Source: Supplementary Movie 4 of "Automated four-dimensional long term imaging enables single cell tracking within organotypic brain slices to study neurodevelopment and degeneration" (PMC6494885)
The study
The authors build an automated spinning disc confocal microscope and a 3D-printed culture insert that holds brain slices at an air-medium interface, and use them to return repeatedly to the same cells in mouse hippocampal and human fetal cortical slices.

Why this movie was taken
It belongs to the part testing whether the setup suits human primary tissue. Slices of developing human cortex (about gestational week 19 to 22; the exact age for this movie is not stated) were infected with an adenovirus expressing EGFP, so only infected cells are visible, as white on black. The authors say this virus restricts labelling to non-post-mitotic cells, although the movie description says neurons. No disease gene or drug is mentioned. One greyscale panel; the printed clock runs from 24 to 432 hours, probably after infection, at about one frame per 24 h. Scale is not given, nor whether frames are projections or single planes.

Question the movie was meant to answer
What do individual labelled cells in a human brain slice do over days to weeks in culture, in position, shape and number?

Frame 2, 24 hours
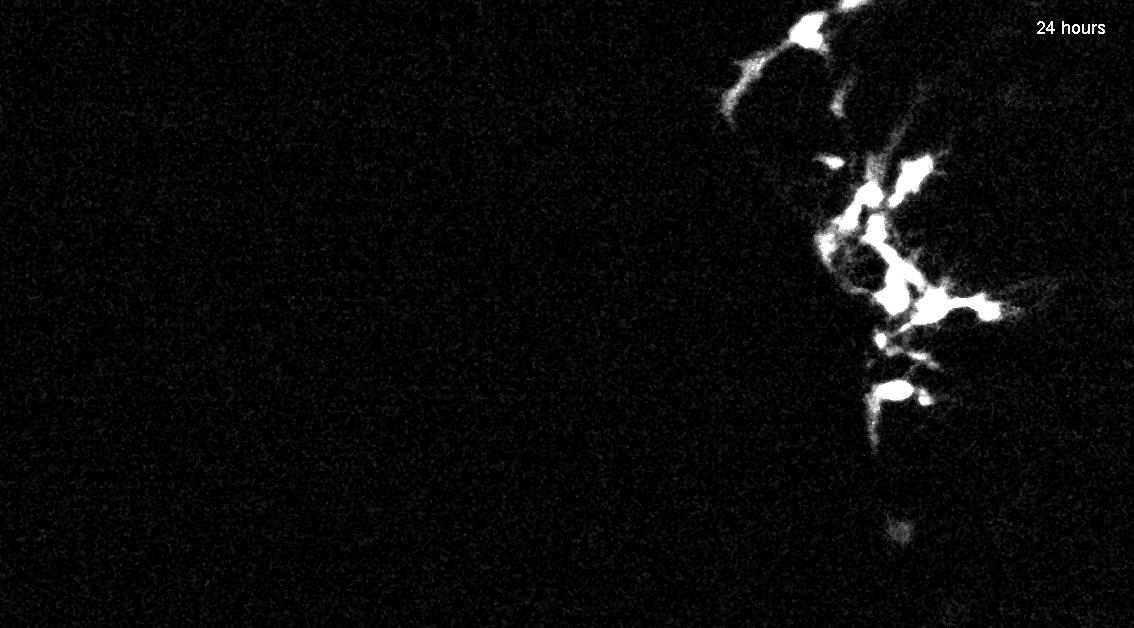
Mid-gestation human cortex is still building itself. In intact tissue, radial glia and intermediate progenitors divide near the ventricle, and young neurons migrate outward, often along radial fibres, before growing axons and dendrites; astrocyte and oligodendrocyte precursors are also starting to appear. In this slice, fed by medium below and oxygen from the air above, EGFP marks only cells that the adenovirus entered and that express its transgene. Adenoviral DNA generally stays outside the chromosomes, so dividing cells should dilute it. Returning to the same cells for over two weeks asks whether they migrate, divide, mature or die.

More cells switch on visible EGFP over the first day: at 0 hours only a touching pair is bright beside a few dim bodies, and by 24 hours the brightly labelled area has grown about fivefold. EGFP is already present at 0 hours, so the clock probably starts after infection rather than at it; late expression, arrival or focus could all add cells. Many have the short, stout processes of immature cells. Most sit in a dense, irregular cluster, where somata touch and thin processes curve around an unlabelled space, perhaps uninfected cells or a vessel. Above it, one cell extends a long, thick process, and an elongated cell below the cluster sends out a tapering one. These shapes fit progenitors or migrating young neurons, but form alone cannot separate them from glia. The dark region beside the cluster may hold uninfected tissue or lie beyond the slice edge.

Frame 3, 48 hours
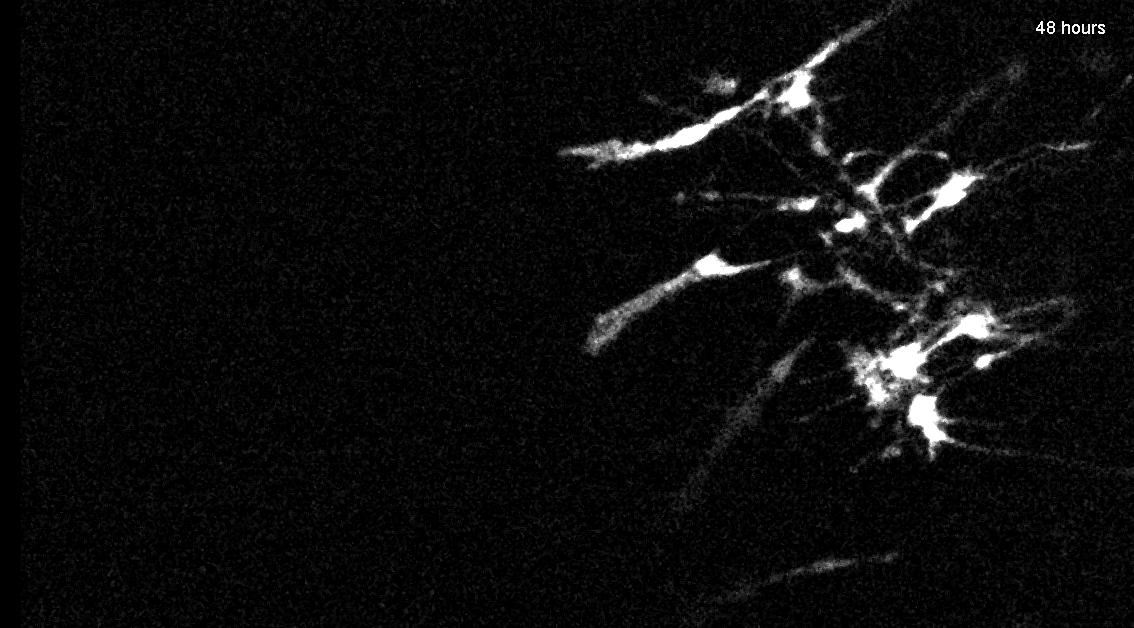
Over this day the cells disperse and polarise: a compact cluster has loosened into separate cells with long processes. Several now reach into the formerly dark region, so that area can admit cells, whether it is unlabelled tissue or the surface beyond the slice edge. Two spindle-shaped cells lead, each with a thick process that ends in a broad or frayed tip on the outward side and a thinner one behind, as expected of cells pulling themselves forward. Probably actin-driven protrusion advances the tip while microtubules extend the shaft and help move the nucleus.

Not every cell travels. The stout cell at the cluster's upper edge seems to stay put, yet grows a long, thin process away from the dark side, while brighter cells below radiate several fine processes. Growth and migration therefore proceed together. One day between images prevents secure matching of most cells, so newly visible ones could be migrants, daughters, late EGFP expressers or cells brought into focus. The broad-tipped shapes could also be glial.

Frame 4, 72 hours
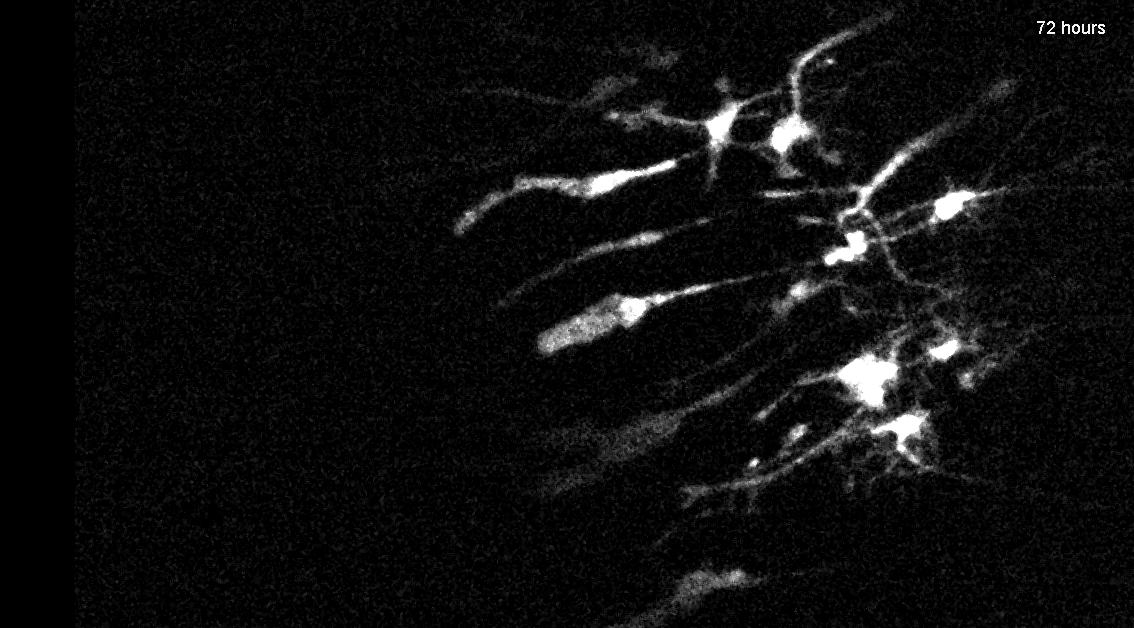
The leading cells keep migrating outward, and soma and front advance by different amounts. In the broad-tipped cell, the soma moves about two to three soma lengths while the front gains roughly half as much, so the leading process becomes shorter and wider and a thin trailing process stretches behind. That fits the cell body catching up with an extended process, as in nucleokinesis, where microtubules and actomyosin probably move the nucleus. In the spindle cell above, if matched correctly, the front advances at least as far as the soma.

More elongated cells now lie roughly parallel behind and beside these two, suggesting a shared guide such as unlabelled fibres, or outgrowth along a surface. The broad front leaves a glial or progenitor identity open.

Deeper in the cluster, the stout cell still holds its place, and multipolar cells near the upper margin and below it bear several processes, consistent with settling or differentiation. No division is visible, though one could be missed between daily images.

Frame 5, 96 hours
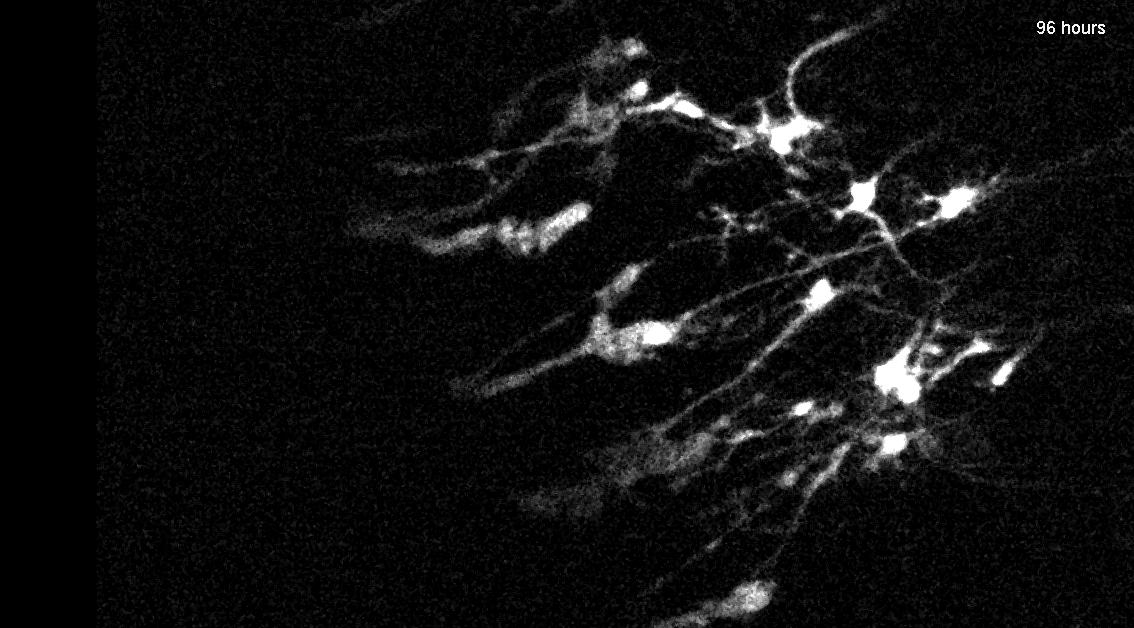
The outgrowth now relies more on extending and branching processes than on moving cell bodies. If matched correctly, the broad-tipped cell has paused: relative to stationary neighbours its soma barely moves, while its blunt front gives way to a smaller sheet with slender extensions reaching further out. Branching to explore, then keeping one branch, is known in migrating neurons, but the fork here could be the neighbouring spindle cell crossing over it. Fine processes near the upper margin also reach beyond yesterday's front.

Behind them, a compact soma now occupies a branch point that was empty yesterday. The nearby two-lobed cell is no longer there, so its nucleus was probably drawn into the junction along an existing process, although a different cell could have arrived.

The outer of the two multipolar cells near the upper margin should not have been read as settling: its place is empty and an elongated body lies just outward, suggesting it resumed migration. The other one, a second stout cell distinct from the one at the inner margin, remains anchored.

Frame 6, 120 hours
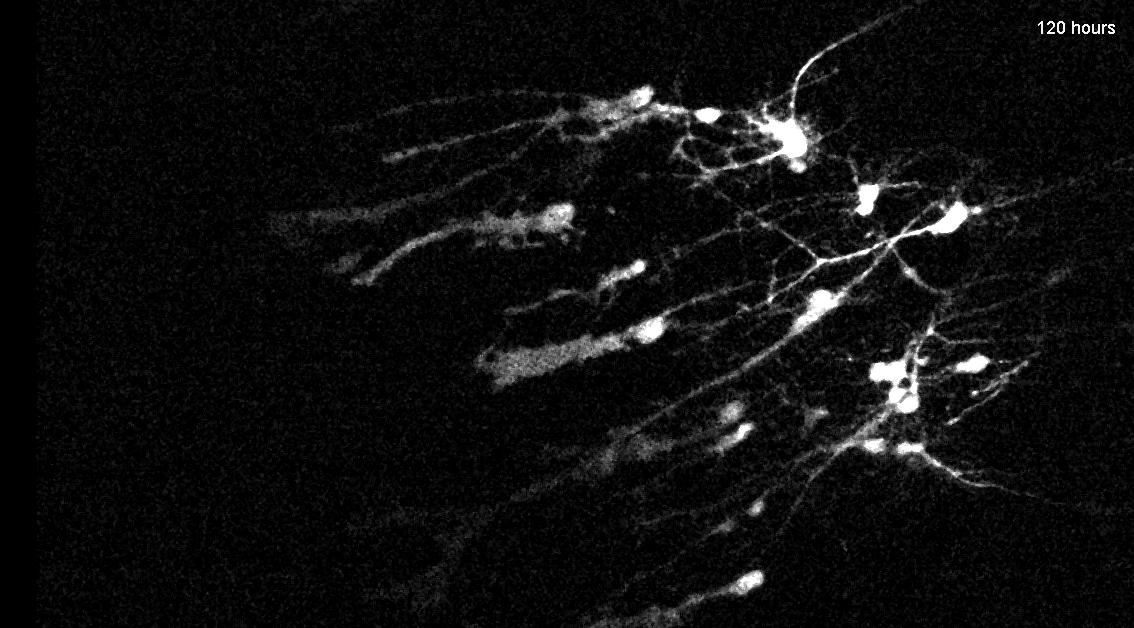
The tissue now shows a division of labour: cells behind the front elaborate branched arbors while outer cells keep reaching outward. The anchored cell at the inner margin holds its place, but its main process is brighter and splits into several fine branches, and the stout cell above has gained a branched, looping process. This looks like neurite branching, probably from actin-rich sprouts stabilised by microtubules, though glial arborisation remains possible.

The broad-tipped cell rebuilds a wide, undivided front while its soma barely moves, and its slim neighbour now lies clearly separate; yesterday's fork was therefore probably two cells crossing, not branching. The upper spindle cell's soma advances modestly and its leading process lengthens more.

Growth is not universal: a nearby multipolar cell no longer shows its thick process, leaving a beaded thread along roughly that path, consistent with pruning or retraction. The lower bright cluster resolves into several rounded bodies, which could reflect separation, division or early degeneration.

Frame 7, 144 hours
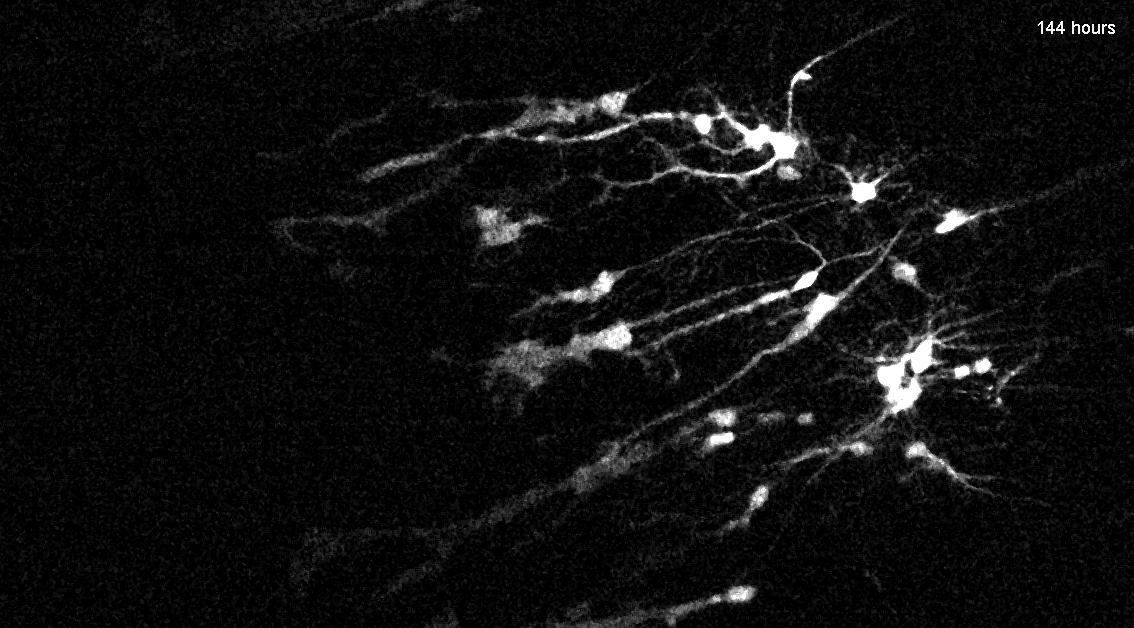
A branched process that looked like a settling arbor now serves as a migration route. A spindle-shaped soma lies just beyond the anchored cell's branch point, with a thick process ahead and the upper branch left behind, so a nucleus was probably pulled down one branch. Because a smaller soma remains at the old site, either two cells overlapped there or the cell divided and one daughter moved; human outer radial glia are known to jump this way before dividing (PMC7467727), but no mitosis is seen.

The broad-tipped cell's soma closes on a front that frays without advancing, again fitting nucleokinesis. The spindle cell above, if matched correctly, moves outward but loses its long leading process, suggesting collapse or retraction, possibly before division or death. The stout upper cell's looping process opens into a longer branched arbor. In the lower cluster, an elongated body is replaced by two small round ones, either daughters or fragments.

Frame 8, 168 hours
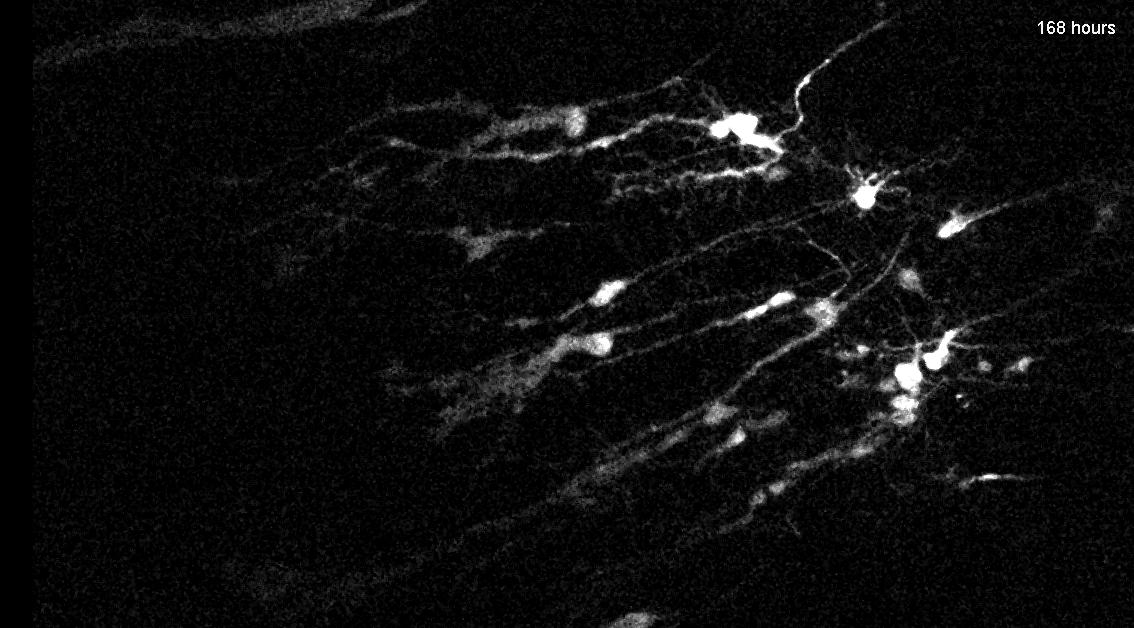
The anchored population is splitting: one part mobilises while another comes apart. The stout upper cells, long fixed, shift their bright somata outward by about one to two soma lengths, while the branched lower process still joins at the old site. This fits translocation along an existing process, so the arbor did not mark a final position.

The spindle cell that left the anchored cell's branch point takes the place of yesterday's swelling, with another swelling just ahead. That fits stepwise nucleokinesis, though two end-to-end daughters remain possible. The branch behind it now meets the larger neighbouring soma instead, so yesterday's link between them may have been overlap. That neighbour has rounded and dimmed.

The broad-tipped cell's front now advances more than its soma, reversing yesterday's pattern.

The lower bright cluster loses most of its radiating fine processes and breaks into rounded bodies of unequal size, favouring retraction and degeneration, although dispersal, division or a focal change could contribute.

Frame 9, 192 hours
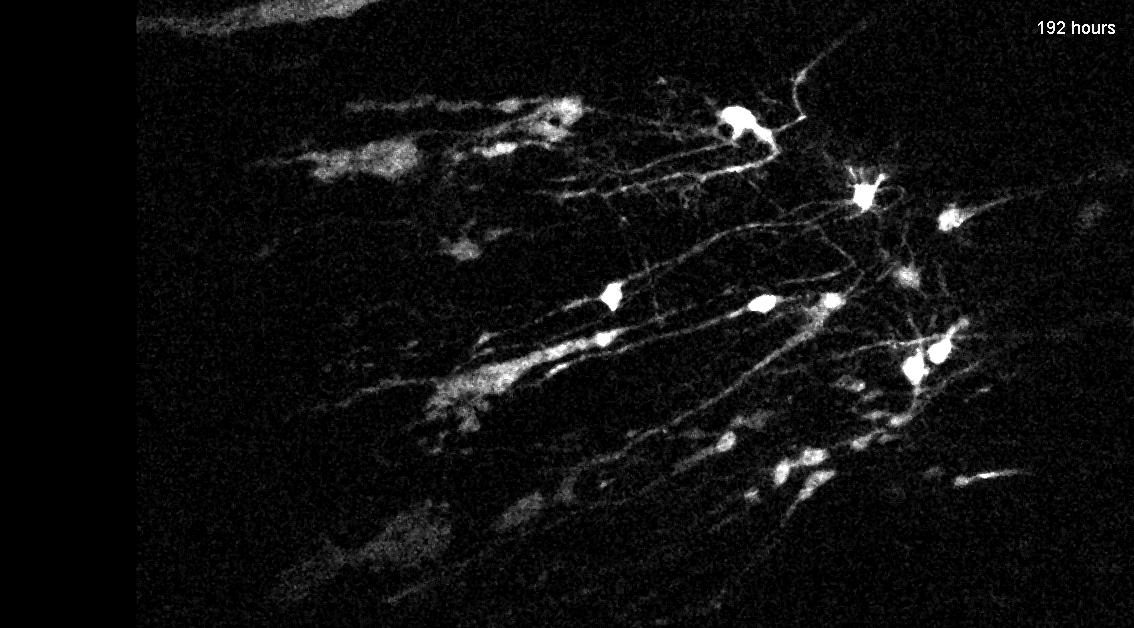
The cells are exchanging one outgrowth for another. The stout upper cell keeps its place while its longest outward process largely disappears, leaving a bright elongated segment and faint traces along its path; its lower branch reaches further out. This could be selective retraction and growth. But yesterday's thickest point on that process is gone, and the segment lies about two of its own lengths further out, as expected if a separate cell body slid along the process and moved on. If matched correctly, the upper spindle cell loses its remaining side processes and becomes compact.

The broad-tipped cell's soma hardly moves, but its sheet-like front becomes denser and a slender process probes ahead, so protrusion again proceeds without translocation. Behind it, the soma and swelling seen yesterday are replaced by one rounded soma between them, favouring nucleokinesis within one cell over two daughters.

Broad, dim bodies are more prominent near the outer margin; arrival, flattening or entry into focus could explain them. In the lower cluster, two bright somata persist with thin processes, so yesterday's degeneration reading was too broad. Other bodies now lie further outward, beside elongated processes, consistent with dispersal, while some neighbours vanish.

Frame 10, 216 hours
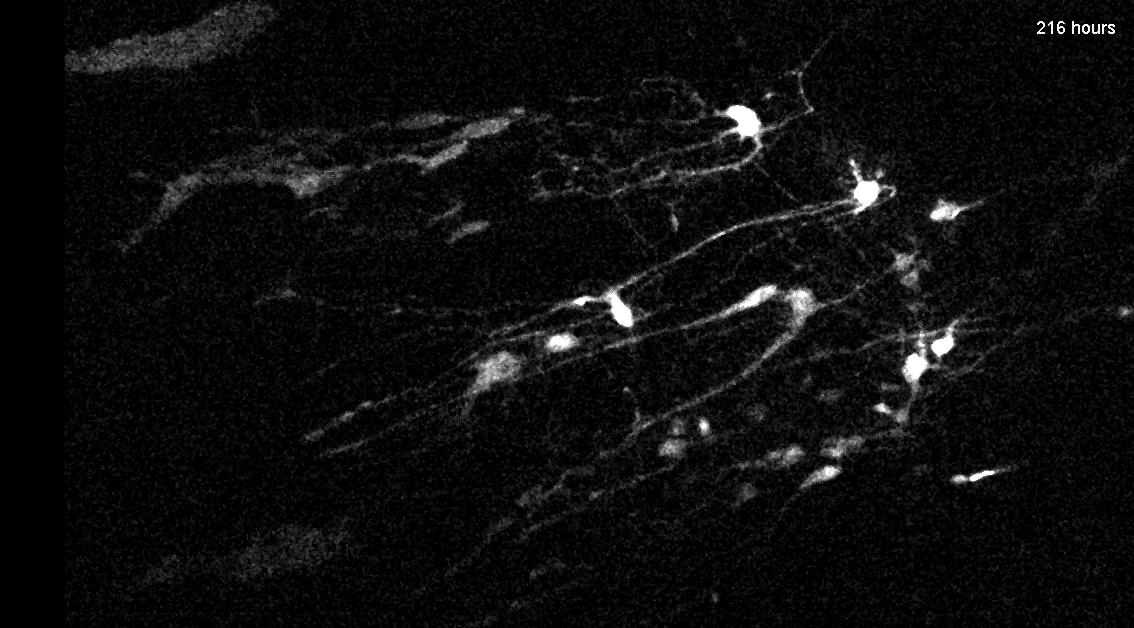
The broad-tipped cell switches from keeping a sheet-like front to reorganising its whole body. Its bright soma shifts outward by about two soma lengths, while the sheet and its stalk are replaced by a separate, dimmer, compact body just ahead. Front collapse with nucleokinesis is plausible, but the dark gap also allows division, fragmentation or two cells that had overlapped. Long, beaded processes now run beyond this site, though their parent cells are unclear.

The slim neighbour of the broad-tipped cell barely shifts; its elongated soma swings to hang from the side of its process, which keeps a small swelling ahead and a long trailing part that runs back to the inner margin. The nucleus may be turning into a side branch. Behind it, another soma enlarges and shifts outward.

Near the outer margin, broad, dim bodies become elongated or trail processes further out, favouring active migration over mere entry into focus. The elongated segment left near the stout cell now lies more than one of its lengths further out, so it is more likely a migrating cell than a leftover piece of process. The stout cell stays put but becomes more compact, and its lower branch dims, so outgrowth there has given way to partial retraction. Small, round bodies replace an elongated cell in the lower group, consistent with division or degeneration.

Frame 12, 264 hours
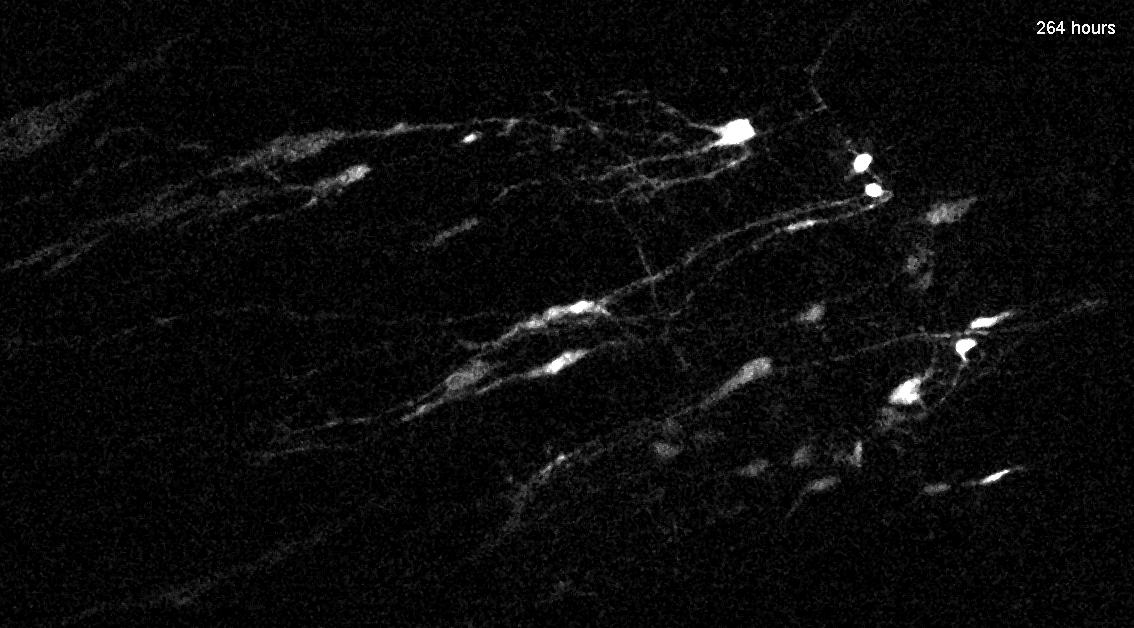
Nuclear translocation now dominates, with cells moving at different times. Two adjoining cells behind the front separate along diverging processes: one soma slides around its curved process by 240 hours, then nearly pauses, while the other makes its larger advance afterward. That second cell probably supplies the bright soma now near the broad-tipped cell's former position, so a follower can look like a stationary cell. The broad-tipped cell's own soma seems to have joined the dim body ahead by 240 hours, favouring nucleokinesis over fragmentation.

The slim neighbour's soma realigns with its process and moves outward, so the suggested turn into a side branch was probably wrong.

Near the inner margin, the bright soma below the stout cell is replaced by two smaller, rounded ones by 240 hours, and both persist. The lower one sits at the end of the long process from the front, and a second, thinner process with a bright swelling has become distinct beside it. Progenitor division could explain the pair, but overlapping cells or degeneration remain possible without visible mitosis. The stout cell stays anchored with its branches.

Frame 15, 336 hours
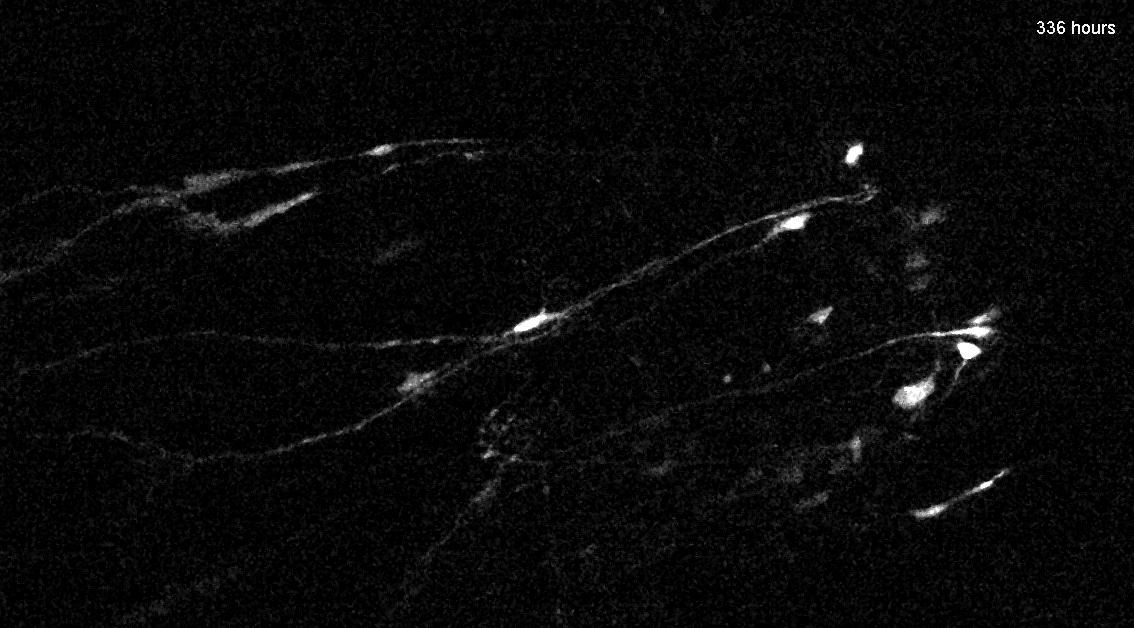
Cell loss now accompanies continued migration. The follower that had just reached the front is replaced by three small round bodies by 288 hours, and these vanish by 312, fitting apoptotic fragmentation and clearance, perhaps by microglia. The stout upper cell keeps its arbor at 288 hours, then loses soma and branches together by 312, leaving a few puncta; abrupt death is likelier than gradual EGFP dilution or defocus. A pear-shaped deeper cell pinches and dims more slowly, until two dots remain.

Survivors still travel. The lower of the paired inner somata stays put through 312 hours, and by 336 a bright soma lies several soma lengths along its lower process, probably through nucleokinesis, which argues against degeneration. The upper process persists after that soma leaves and runs to the front cell, so it is probably that cell's trailing process rather than one inherited at division.

The front somata advance by only about one soma length, while thin, axon-like fibres extend far outward from their site. The lower inner process passes beneath the bright front soma and joins this bundle, so at least one fibre could belong to the inner cell instead. The fibres suggest neuronal maturation without proving it.

